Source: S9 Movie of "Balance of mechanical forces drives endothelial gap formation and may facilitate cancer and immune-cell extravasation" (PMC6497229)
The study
The authors combine a computational model of an endothelial monolayer with live imaging of cultured human umbilical vein endothelial cells (HUVECs), to study gaps between endothelial cells and how they relate to the passage of other cells across the layer.

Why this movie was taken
It belongs to the part where cancer cells are added to the monolayer. HUVECs express VE-cadherin-GFP (green), which marks the junctions between endothelial cells. The tumour cells are MDA-MB-231 expressing tdTomato (red). In the described protocol, HUVECs are grown to confluence on glass-bottom dishes, and suspended tumour cells are added on top and left to settle for about 10 min before imaging on a confocal microscope at 37 °C and 5% CO2. Single panel, one image every 12 min, 35 frames. No clock or scale bar is visible in the supplied frames; the z-range or projection shown is not stated for this movie.

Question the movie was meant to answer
What do tumour cells do over time on an endothelial monolayer, where are they relative to the endothelial junctions, and do those junctions change around them?

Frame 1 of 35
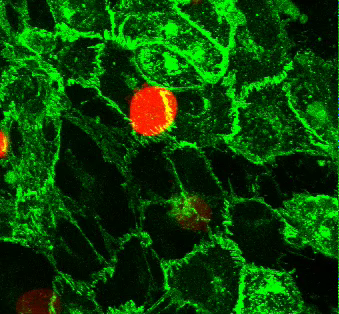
Human umbilical vein endothelial cells form a thin sheet here, held together by VE-cadherin, whose extracellular domains bind their counterparts on the neighbouring cell. In endothelium generally, catenins couple these bonds to actin, so a junction is a balance between adhesion and contractile pull that constantly remodels and can briefly open. The experiment asks whether MDA-MB-231 breast cancer cells exploit or alter those weak points.

The sheet looks connected but uneven. Some borders are smooth and linear, while others are serrated, with short fingers perpendicular to the border, a form that in other work reflects actin bundles pulling across the junction. VE-cadherin-GFP levels vary widely between cells, and bright perinuclear pools in some probably represent protein in the secretory or endocytic pathway. Dark areas may therefore be low-expressing cells rather than holes.

The central tumour cell is still rounded, with only small protrusions or blebs at one edge, as expected soon after settling. It lies where several endothelial borders converge, and a VE-cadherin band crosses its footprint, so a junction persists there. Dimmer tumour cells nearby also overlap junctional signal; they may express less tdTomato or lie out of focus. Without depth information, overlap cannot show whether any cell has begun to cross.

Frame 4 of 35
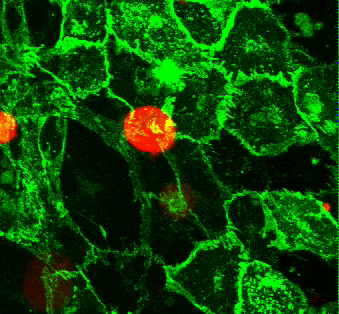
The endothelial sheet is rearranging faster than the tumour cells are changing shape. The small, smooth-edged endothelial cell bordering the central tumour cell first narrows, then loses its outline between the last two time points, leaving a compact, star-shaped VE-cadherin mass. It has probably retracted or rounded up, pulling in or internalising junctional cadherin; division, death with extrusion, or sliding over a neighbour could look similar. The tumour cell might have contributed, but one nearby collapse cannot show that, and the dim area left behind is not proof of a gap.

The central tumour cell remains round, shifts slightly away from the collapsing cell, and now has small protrusions on its opposite side. VE-cadherin across its footprint breaks from one band into patches, while several borders still run up to its edge, so the junctions there are remodelling rather than simply opening. The dimmer tumour cells also shift but still overlap junctions. None has spread or clearly crossed.

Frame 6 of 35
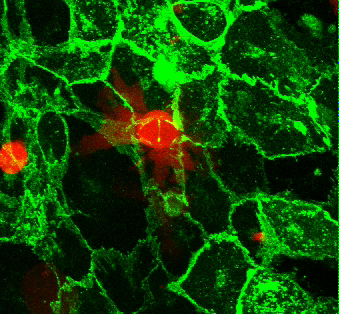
The central tumour cell has switched from a round, settled state to active spreading, probably driven by Rac- and Arp2/3-dependent actin assembly. Within 12 min it sends thin, dim lobes mainly to one side; 12 min later they radiate nearly all around it while the bright body narrows, consistent with cytoplasm moving into the lobes.

These lobes pass beyond several endothelial borders, yet VE-cadherin lines continue across them. The cell is probably spreading beneath the endothelium, having entered where borders converge; spreading over the top remains possible without depth information. VE-cadherin patches over its body have become curved margins with a straight line between them, suggesting that junctions rearrange around or above it rather than dissolve.

The small neighbouring tumour cell loses its round outline beside a faint streak, so it may be flattening too. The other two remain rounded. Farther away, serrated endothelial borders become straighter, so remodelling is not confined to tumour contact.

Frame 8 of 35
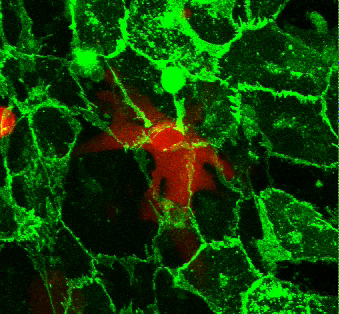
The central tumour cell keeps moving its volume from the rounded body into its spread part. The bright body shrinks while separate lobes brighten and fuse into a broad sheet, mostly on one side, so spreading is becoming polarised. VE-cadherin lines still run unbroken over these lobes, which strengthens the case for spreading beneath the endothelium, though without depth it is not proof. The curved margins close in with the shrinking body and the line between them disappears. They may be the rim of an opening that narrows as the cell passes through.

The small dim neighbour is spreading too. Its faint streak grows within 24 min into an arm, with about a quarter of the central sheet's tdTomato signal, that crosses an unbroken endothelial border, while a VE-cadherin-positive ball stays where the cell had been round. A second tumour cell has therefore flattened almost as early as the central one.

A second endothelial cell, near the tip of a central lobe, loses its outline within the last 12 min and becomes a compact VE-cadherin mass; the first mass is now a smooth sphere. Mitotic rounding or death could explain either. Borders now run up to the second mass, so neighbours are probably closing in.

The tumour cell to the left briefly turns ragged, then smooth again, without spreading. Distant borders regain perpendicular fingers, indicating that junction tension fluctuates independently of tumour contact.

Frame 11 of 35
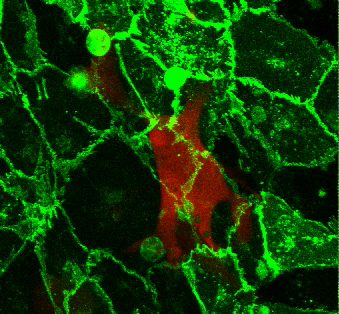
The central tumour cell has almost finished flattening: its rounded body empties within 24 min into an even, bright sheet, leaving a small round remnant beside the converging borders, perhaps the last part to pass through. Its pointed side arm withdraws, while the far end extends and forks and a new arm forms nearby, so it is now elongated and crawling rather than spreading evenly. The dim neighbouring tumour cell lies between the prongs, its tdTomato a sharp step below theirs, so the two cells meet there without merging. The opposite lobe thins to a dim arm on a narrow neck. VE-cadherin lines persist across the central cell but become kinked and branched, consistent with borders rearranging above it; the curved rim is gone, suggesting closure.

Endothelial rounding continues. The second mass becomes a sphere, and two more cells near the lobes collapse while neighbours expand into the space. The first sphere has not divided, which makes mitosis less likely for it; death or extrusion fits better. Clustering suggests tumour influence without proving it. The left tumour cell leaves view without having spread.

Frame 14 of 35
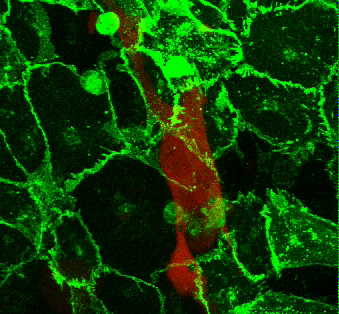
The central tumour cell has gone from broad spreading to stretching along one axis, probably through competition between its protrusions. Its forked far end reorganises: a side lobe pushes into a dark area within 12 min, then withdraws, while one arm crosses an endothelial border and swells beyond a thin neck. The opposite dim arm was not being lost: it narrows and lengthens past the second endothelial sphere, and another broadens beside the first. The round remnant is gone, so flattening looks complete. The dim neighbouring tumour cell draws in its long arm and gathers into an oval lodged against the neck.

VE-cadherin bands still bridge the arms, again favouring a position beneath the endothelium. Over the body, though, the branched border breaks up; one line now ends freely while a meshwork forms along the cell's edge. The border may be discontinuous there, or leave the imaged plane.

Several small VE-cadherin-positive spheres now cluster over the cell's far end, and a dim sphere drifts toward them. They look like loose fragments of dying or extruded endothelial cells. In the far arm a small round pit excludes tdTomato and carries VE-cadherin signal, so the tumour cell may be dented by such a fragment or have engulfed one. No sphere has visibly divided.

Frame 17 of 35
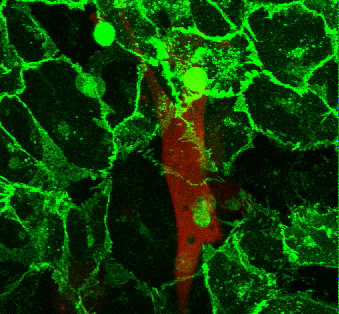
The central tumour cell settles its competing protrusions by consolidating into one thick trunk. A thin side spike retracts, then the thin neck widens over 12 to 24 min and the swollen far arm merges with the body, probably as contractility and internal flow push cytoplasm through. At the opposite end one arm thins while the other lengthens beneath the speckled endothelial cell, with its tdTomato broken up by that cell's VE-cadherin puncta. The dim oval beside the neck, the neighbouring tumour cell, moves across to the trunk's other flank and sends a thin arm outward there. Another faint sheet along that flank could belong to either cell.

The VE-cadherin line that ended freely over the body now crosses it completely, favouring a border that re-formed or returned to the imaged plane over a lasting break. The meshwork beside it gathers into comb-like fingers, suggesting renewed pull. The large endothelial cell alongside narrows as a neighbour's border advances, and its upper edge frays into short strokes, a possible local weakening.

The first endothelial sphere slides over the tumour arm without dividing, supporting extrusion rather than mitosis.

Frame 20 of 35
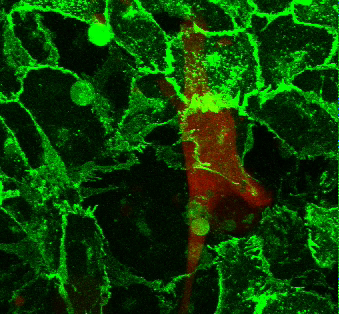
The central tumour cell now resolves the contest at its upper end. Its left arm thins to a thread and within the last 12 min withdraws to a blunt stub, while the arm beside it lengthens into a straight band under the speckled endothelial cell. Shed adhesions and contractile recoil probably drive the withdrawal. The body broadens up to that cell's border, then narrows abruptly, perhaps squeezed there. At its other end the tail thins as a thick side arm grows out, so the cell is repolarising again. The dim neighbouring tumour cell, still about a third as bright in tdTomato, is rounded up in the recess between tail and side arm, so that dim area is a second cell rather than a web of the first.

The first endothelial sphere flattens against that border, then disappears, leaving a VE-cadherin-rich band of fingers. It may have re-spread, fused with or been engulfed by the speckled cell, or floated off, so my extrusion reading is weakened. Over the body, the comb-like border smooths, then kinks, with one branch following the new arm.

Away from the trunk, the large dark endothelial cell's left border breaks into long, separate fingers, perhaps a local opening.

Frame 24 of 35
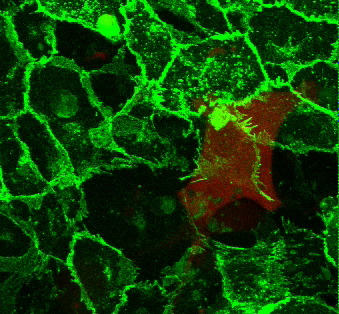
The central tumour cell turns its leading end by about a right angle while its body widens and shifts the same way. Its arm beneath the speckled endothelial cell withdraws over about 36 min, as a flank lobe follows that cell's lower border and finally crosses into the next endothelial territory. The tail thins and breaks into dim patches, so adhesions there are probably releasing while actin assembly drives the lobe. The dim neighbouring tumour cell stays in the recess behind the side arm, and a thin process of matching brightness now extends on the other side of the tail, probably its own.

An unbroken VE-cadherin line now crosses the widened body, again fitting movement beneath a lasting junction. At the lobe, however, the neighbouring endothelial cell's diffuse signal stops at the tumour edge, so that cell may be thinned, lifted or displaced. Long VE-cadherin fingers there suggest local pull.

The finger-rich band condenses into a mass separate from the re-drawn speckled-cell border; it is probably the first sphere's remnant, making fusion or engulfment less likely. A dim sphere shifts off the tumour cell, consistent with loose debris. The large dark cell's frayed left border largely reconnects, weakening my suggestion of an opening.

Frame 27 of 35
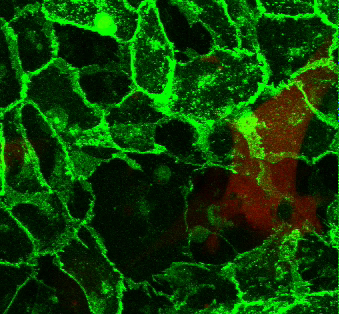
The central tumour cell commits to its new direction. Its leading lobe advances steadily beneath one endothelial border, then passes under a second within about 24 min and reaches the field edge, while the opposite flank retracts and the tail shrinks to a nearly isolated patch, probably from adhesion release behind active protrusion. The rear is not simply withdrawing: in the last 12 min the central cell spreads over the recess between tail and side arm, around a small round area that excludes tdTomato. The dim neighbouring tumour cell that had occupied the recess now bulges from the opposite flank, joined to the thin process already there, so it has probably slipped under or over the central cell.

VE-cadherin lines stay continuous across the lobe, again supporting passage underneath. Over the body, the comb-like border broadens into a mesh-like band, suggesting overlapping membranes and less perpendicular pull. The neighbour's diffuse signal still stops at the lobe's flank, so that cell is probably thinned there.

Beside the retreating flank, endothelial borders reorganise around smooth, round dark areas, either small gaps or low-expressing cells. At the opposite side of the field another tumour cell enters view, already thin and flattened, possibly the one that left.

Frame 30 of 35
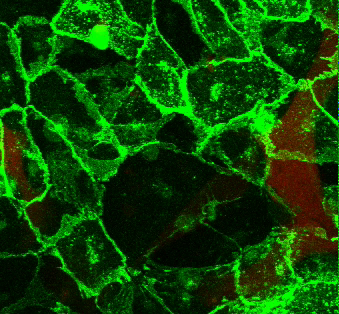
The central tumour cell now moves by retracting its old flank while extending a new lobe. The sheet that had filled its rear recess empties progressively over 36 min, and the tdTomato-free patch in it fades; the patch carries no extra VE-cadherin, so it was probably a hole in a thin sheet. Meanwhile a lobe spreads beneath the speckled endothelial cell below and reaches under the next, with VE-cadherin borders unbroken across it. The dim strip left behind is the neighbouring tumour cell, now drawn out into an elongated body that keeps about a quarter of the central cell's tdTomato signal, rather than a stretched tail.

At the opposite side of the field, the flattened tumour cell elongates and crosses under an endothelial border, as the central cell did.

Where the flank withdrew, one round dark area acquires VE-cadherin puncta around it and a closed outline. It therefore belongs to a low-expressing cell, not a gap; the other remains unresolved. The mesh-like band narrows to a border along the tumour edge. Nearby, the large dark cell's thin right border breaks within 12 min and is only partly redrawn, leaving a free end and a possible discontinuity.

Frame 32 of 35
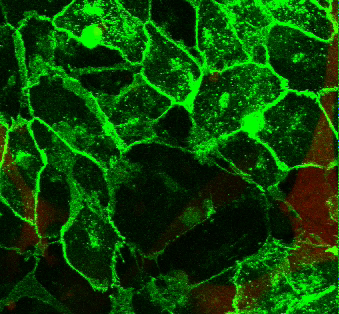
The central tumour cell is leaving, and the endothelial junctions above its former flank are tightening rather than staying open. Its upper trunk narrows as its flank retreats, uncovering an endothelial cell full of VE-cadherin puncta. The frayed, mesh-like border there becomes a thin continuous line within 12 to 24 min, probably as membrane overlap resolves and perpendicular pull eases. The rounded VE-cadherin mass briefly lies apart from the border, then sits on it, fitting a loose remnant.

The tumour cell at the opposite side keeps advancing: its rear thins while its front broadens beyond the border, which stays unbroken across it. At its front, however, VE-cadherin becomes patchy, and the adjacent endothelial corner pulls back, leaving a thin bridge. A small gap may be opening there.

Away from the trunk, the branched border between the dark cells simplifies: one branch disappears, while the large dark cell's broken border is redrawn as a single line along the dim tumour cell, faint toward its far end. My suggested discontinuity therefore mostly closes. Strands span the cell's lower corner, where junction loss, overlap or a gap remain possible.

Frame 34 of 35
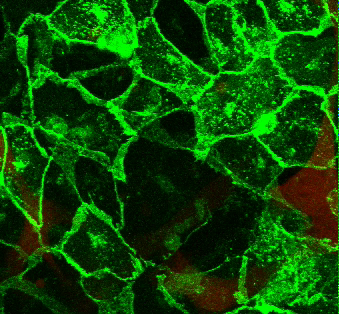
The endothelial junctions keep rebuilding as the tumour cells move, here partly through sheet-like overlap. Near the converging borders, a narrow VE-cadherin band fans into a diffuse patch within 12 min, and faint signal covers part of the adjacent dark polygon, probably a thin lamella extending from a neighbour. In cultured endothelium such overlapping lamellipodia lay down VE-cadherin plaques that restore adhesion (PMC7815704).

The central tumour cell's upper trunk thins further, while its body sends a point toward the dark cells. The lobe beneath the lower speckled cell pushes toward the dim, elongated tumour cell; the thin VE-cadherin border over it fragments, so cover here may be incomplete. On the opposite side, the retracted endothelial corner reconnects with a thicker border within 12 min, so the gap I suggested there probably did not persist.

The second endothelial sphere, bright over the far endothelial cell, flattens into a broad mass in the last 12 min, and the first sphere's mass elongates along its border. This weakens my reading of them as loose remnants: they may be re-spreading or merging with cells, though neither visibly divided.

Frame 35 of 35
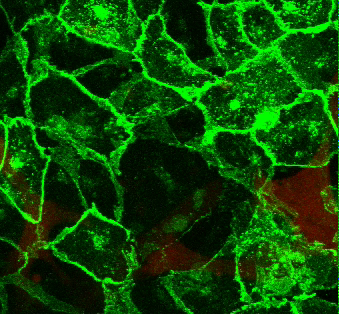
The endothelial sheet is still remodelling over the last 12 min while the central tumour cell flows sideways beneath it. Its lower lobe leaves the endothelial cell below and narrows into a band that meets the dim, elongated tumour cell. A sharp step in tdTomato, with the lobe about three times brighter, marks their contact, so they remain two cells. The central cell's upper trunk thins further under an unbroken VE-cadherin border. At the opposite side, the other tumour cell moves little beyond extending one thin side arm, and the reconnected endothelial corner holds.

Near the converging borders, the lamella over the dark polygon gains a sharp, straight edge, and a neighbouring thick border disperses into a diffuse sheet, both suggesting overlap. Small dark spots appear at two multicellular corners away from tumour contact; they may be brief gaps or uncovered low-expressing membrane. The broad mass over the far endothelial cell disperses, favouring re-spreading or merging over loose debris.

Overall, the movie favours tumour cells entering at converging borders and crawling beneath junctions that rearrange and mostly re-form, but without depth it cannot prove crossing.

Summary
VE-cadherin bonds, balanced against contractile pull, hold the endothelial sheet together while it continually remodels. The central tumour cell begins round, where several borders converge (0 min, frame 1). At about 48-60 min it sends out lobes, and its body empties into them (84 min, frame 8), flattening by about 120-156 min. VE-cadherin rims around the shrinking body close, consistent with passage through a small opening that reseals. The cell then elongates, sets protrusions against each other and forms a thick trunk (192-228 min). It turns by about a right angle near 276 min and crawls on until 408 min, probably by actin-driven protrusion and rear release. A dimmer neighbouring tumour cell flattens at 60-84 min, stays against the central cell for hours and separates as an elongated cell after about 312 min. Borders above them kink, break locally and mostly re-form. A third, already flattened tumour cell enters view near 300 min and crosses a border by about 336-348 min. Several endothelial cells collapsed into bright masses early on; I first favoured death or extrusion, but some later flattened or dispersed, so their fate is unresolved.

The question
The movie answers partly. It clearly shows tumour cells changing from round to spread and migratory (the central cell in frames 1-11, its dim neighbour in frames 5-8), and the central cell later redirecting (frames 20-27). The central cell starts at converging junctions, then extends across many borders. VE-cadherin lines continuous over its body and lobes (frames 8, 24, 30, 35) favour crawling beneath the endothelium, but without depth, crossing is not proven. Nearby junctions do change: rims close (frames 8-11), a border breaks and returns (14-17), and a retracted corner reconnects (32-34). Distant borders remodel too, and the study's tumour-free HUVEC movie also shows serrated and smooth borders that move and rearrange. Border remodelling alone therefore cannot be assigned to the tumour cells.

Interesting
1. Endothelial cells near the tumour cells collapse into VE-cadherin-rich masses (frames 4-11; two are bright in frame 8). The first slides, flattens and persists as a mass on a border; the second stays spherical until it spreads out in frames 33-35. No comparable cell-sized sphere forms in the tumour-free movie, but that is one field with no matched interval. Tumour contact might trigger retraction or death, or weakly attached cells might already be failing. The collapses are clear; the cause is uncertain. Test with caspase and membrane reporters, and compare collapse rates with distance from tumour cells and in matched tumour-free sheets.

2. Borders switch between serrated and smooth, also away from tumour contact, and many look more continuous by frame 35. The sheet may be relaxing or maturing, which could alter its permissiveness. I am moderately confident in the trend, although the field shifts. Test with live actin imaging, traction measurements and mild ROCK inhibition.

3. Tumour cells differ in timing. The central cell and its dim neighbour both spread within about 60-84 min, one to the left is still round when it leaves view near 108 min, and another dim cell stays round to at least 312 min. Local access to a weak junction may set the delay, the first cell may ease entry for a neighbour, or the cells may differ intrinsically. Confidence is low, with few cells. Test with z-stacks of many cells, relating spreading time to landing site and to nearby entries.

